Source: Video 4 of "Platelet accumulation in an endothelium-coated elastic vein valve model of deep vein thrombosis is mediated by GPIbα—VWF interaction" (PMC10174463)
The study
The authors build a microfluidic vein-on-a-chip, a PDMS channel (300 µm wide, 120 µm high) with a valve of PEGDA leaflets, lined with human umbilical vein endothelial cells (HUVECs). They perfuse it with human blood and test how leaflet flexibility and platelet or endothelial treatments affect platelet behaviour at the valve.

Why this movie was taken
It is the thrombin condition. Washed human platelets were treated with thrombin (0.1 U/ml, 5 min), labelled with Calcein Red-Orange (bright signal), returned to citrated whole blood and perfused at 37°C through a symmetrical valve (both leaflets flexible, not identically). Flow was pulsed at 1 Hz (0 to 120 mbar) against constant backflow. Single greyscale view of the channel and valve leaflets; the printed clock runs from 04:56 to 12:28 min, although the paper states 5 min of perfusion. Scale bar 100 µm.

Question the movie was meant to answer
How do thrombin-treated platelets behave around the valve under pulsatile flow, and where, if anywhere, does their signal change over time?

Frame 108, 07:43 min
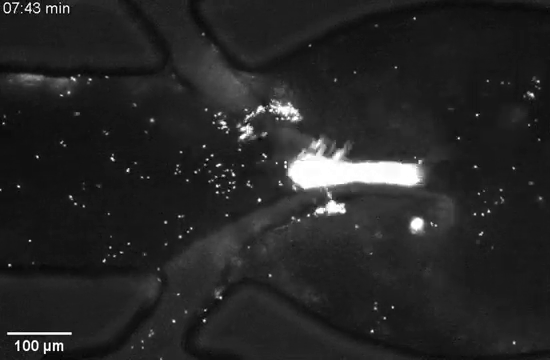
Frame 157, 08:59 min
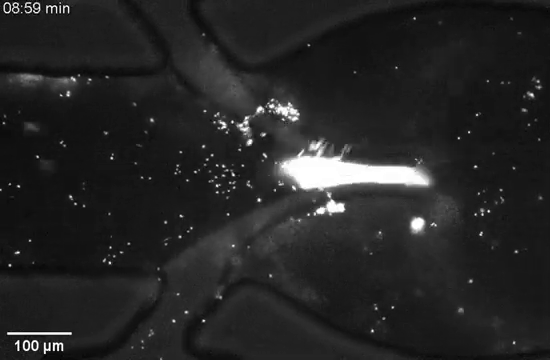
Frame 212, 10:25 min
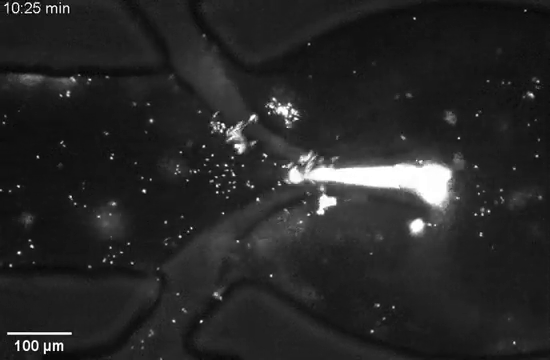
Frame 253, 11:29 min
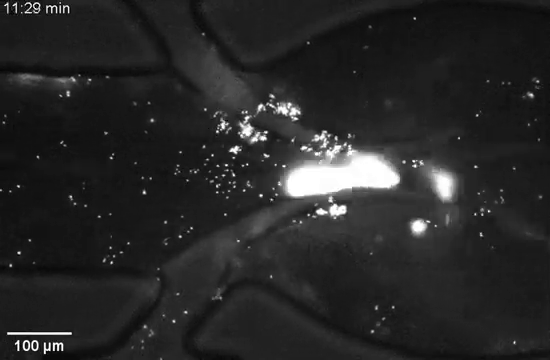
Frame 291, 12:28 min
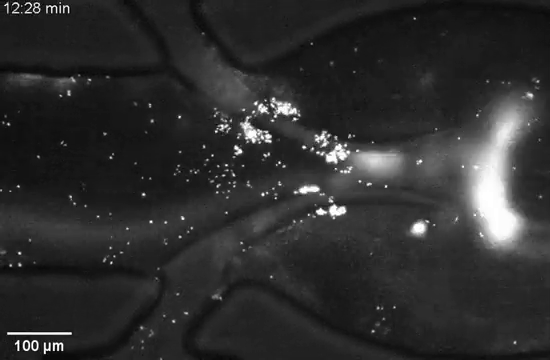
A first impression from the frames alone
A dim out-of-focus patch marks a possible fixed anchor, faintly visible before expulsion. Seen: after expulsion a blurred patch about 50 µm long stays between the leaflets, while the leaflet platelets beside it are sharp. A fainter haze lies in nearly the same place in frame 224, when the stretched aggregate has slid downstream and uncovered it. Within each beat the aggregate's upstream end moves far more than the leaflet platelets (about 110 µm against 25-40 µm in the first beat), so it slides along the imaged leaflet faces. Inference: its hold may lie out of focus, perhaps on the roof, the floor or a leaflet edge, and the patch may be that foothold rather than debris torn off at the end. This would separate the anchor from the luminal leaflet deposits.

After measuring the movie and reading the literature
Blurred clot remnant, but no proven fixed anchor
When a platelet clump is pushed out of the model vein valve (one event), a blurred piece stays behind; it is more likely the clump's own stretched or torn rear end than a lasting foothold, because that spot showed no comparable signal in five earlier beats.

What cannot be tested comes first: the movie ends two frames after the event, before the valve closes, and has no depth information. Whether the patch is attached, and at what height, is unknown.

In the last beat the thrombin-treated platelet aggregate is driven out from between the leaflets and folds across the valve mouth. A blurred patch of about 73 x 30 µm remains. It is real: unsaturated, unmoved between frames 290 and 291, and about four times softer-edged than nearby platelets. This is one event.

The proposal was a fixed, out-of-focus anchor already visible in frame 224. Two results go against it. In 5 of 5 consecutive beats (frames 174-216) the aggregate sat downstream and uncovered the site, which had a median of 71-88 against 195 later. And with held-out beats as the reference, the haze in frame 224 is within the aggregate's own glow; only 2 of 5 later beats rise clearly above it, 16-22 µm upstream of the patch. The limit matters: a foothold about half as bright as the patch would have been found, but one at a quarter could hide.

The more likely reading is that the patch is the aggregate's own rear, stretched or torn. Open frames of four earlier beats show by eye a soft rear blob, a bridge and a front; two of the four also resemble frame 290 in measured position and brightness, while the measurement fails in the other two. At closure the rod re-formed. The patch is brighter than most of these precedents, and even the expulsion is unproven, since the front moved 270 µm and then only about 14 µm.

The motion claim holds for the first beat: 129 µm for the aggregate's rear, 31-67 µm for leaflet platelets. Saturation prevents separating sliding from shape change.

Other movies changed my first view. The largest losses in Videos 3, 5 and 8 each left residual signal at the leaflet, 3 of 3 examined. In Video 5 a blurred ghost outlasts several beats and then fades; in Video 3 it is mixed with sharp platelets; in Video 8 a blurred patch precedes and survives the loss of a sharp mass. These were chosen as the deepest drops and the boxes drawn by eye. They support remnants in general, not a fixed anchor in this movie.

Figure 3A prints blurred bodies without comment, and the paper says the masses stayed anchored. The group's 2020 paper already reports aggregates that detach and re-form. Longer recording and z-stacks would decide.

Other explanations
1. An out-of-focus foothold there throughout (the reader's idea), about 10%. For: the rear focus lies near the site from 05:04 to 09:10; Figure 3A prints a blurred body there at 1, 3 and 5 min; Video 8 shows such a patch before a loss. Against: no comparable signal in 5 of 5 beats, 174-216; frame 224 is within glow. A foothold at a quarter of the patch's brightness or less would be missed.
2. A small new deposit, formed late near the upper leaflet, that became the foothold, about 15%. For: haze above held-out glow in frames 255-265. Against: only 2 of 5 beats, 16-22 µm upstream, about a quarter of the patch's signal.
3. A loose or briefly trapped clump, about 7%. For: only two frames. Against: no shift between them.
4. Compression ghost or scattered glow, about 3%. Against: the patch loses signal between frames and is separated from the front by a dip (minimum 77-86).

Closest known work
PMC7497694 (opened in passages), same group, 2020: same valve type without endothelium, resting platelets. Same: an aggregate builds at leaflet tips under 1 Hz pulsed blood, detaches at a critical size (93 s in one case) and forms again. It also states that a 3-5 µm PEGDA layer stays liquid beside the PDMS so leaflets move freely, leaving gaps where platelets might lodge (inference). Different: no remnant or foothold in the passages read. PMC10174463 (opened): the source. PMC7675984 (abstract opening only): adhesive versus cohesive clot failure in wounds. PMC12520524 (abstract opening only): fatigue rupture of fibrin clots under pulsatile flow. Left as new: only that residual signal can stay at the leaflet after a loss, seen in 1 event here and 3 of 3 examined elsewhere.

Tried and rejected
In-sample glow reference: replaced by leave-one-beat-out, which removed the apparent excess in frame 224. Injection showed the detection limit. Glow subtraction is unusable where the blob counts as aggregate (134, 164) or covers the site (270-281). Motion blur and compression ghost: unlikely. Aliasing of the beat: rejected, the same bodies persist across most adjacent closed frames (r 0.87-0.995; one pair 0.52). Edge width: uninformative. My earlier statement that no comparable loss occurs in the other movies was wrong; it rested on sampled sheets, and a full-frame search found candidates. Literature searches gave no closer match.

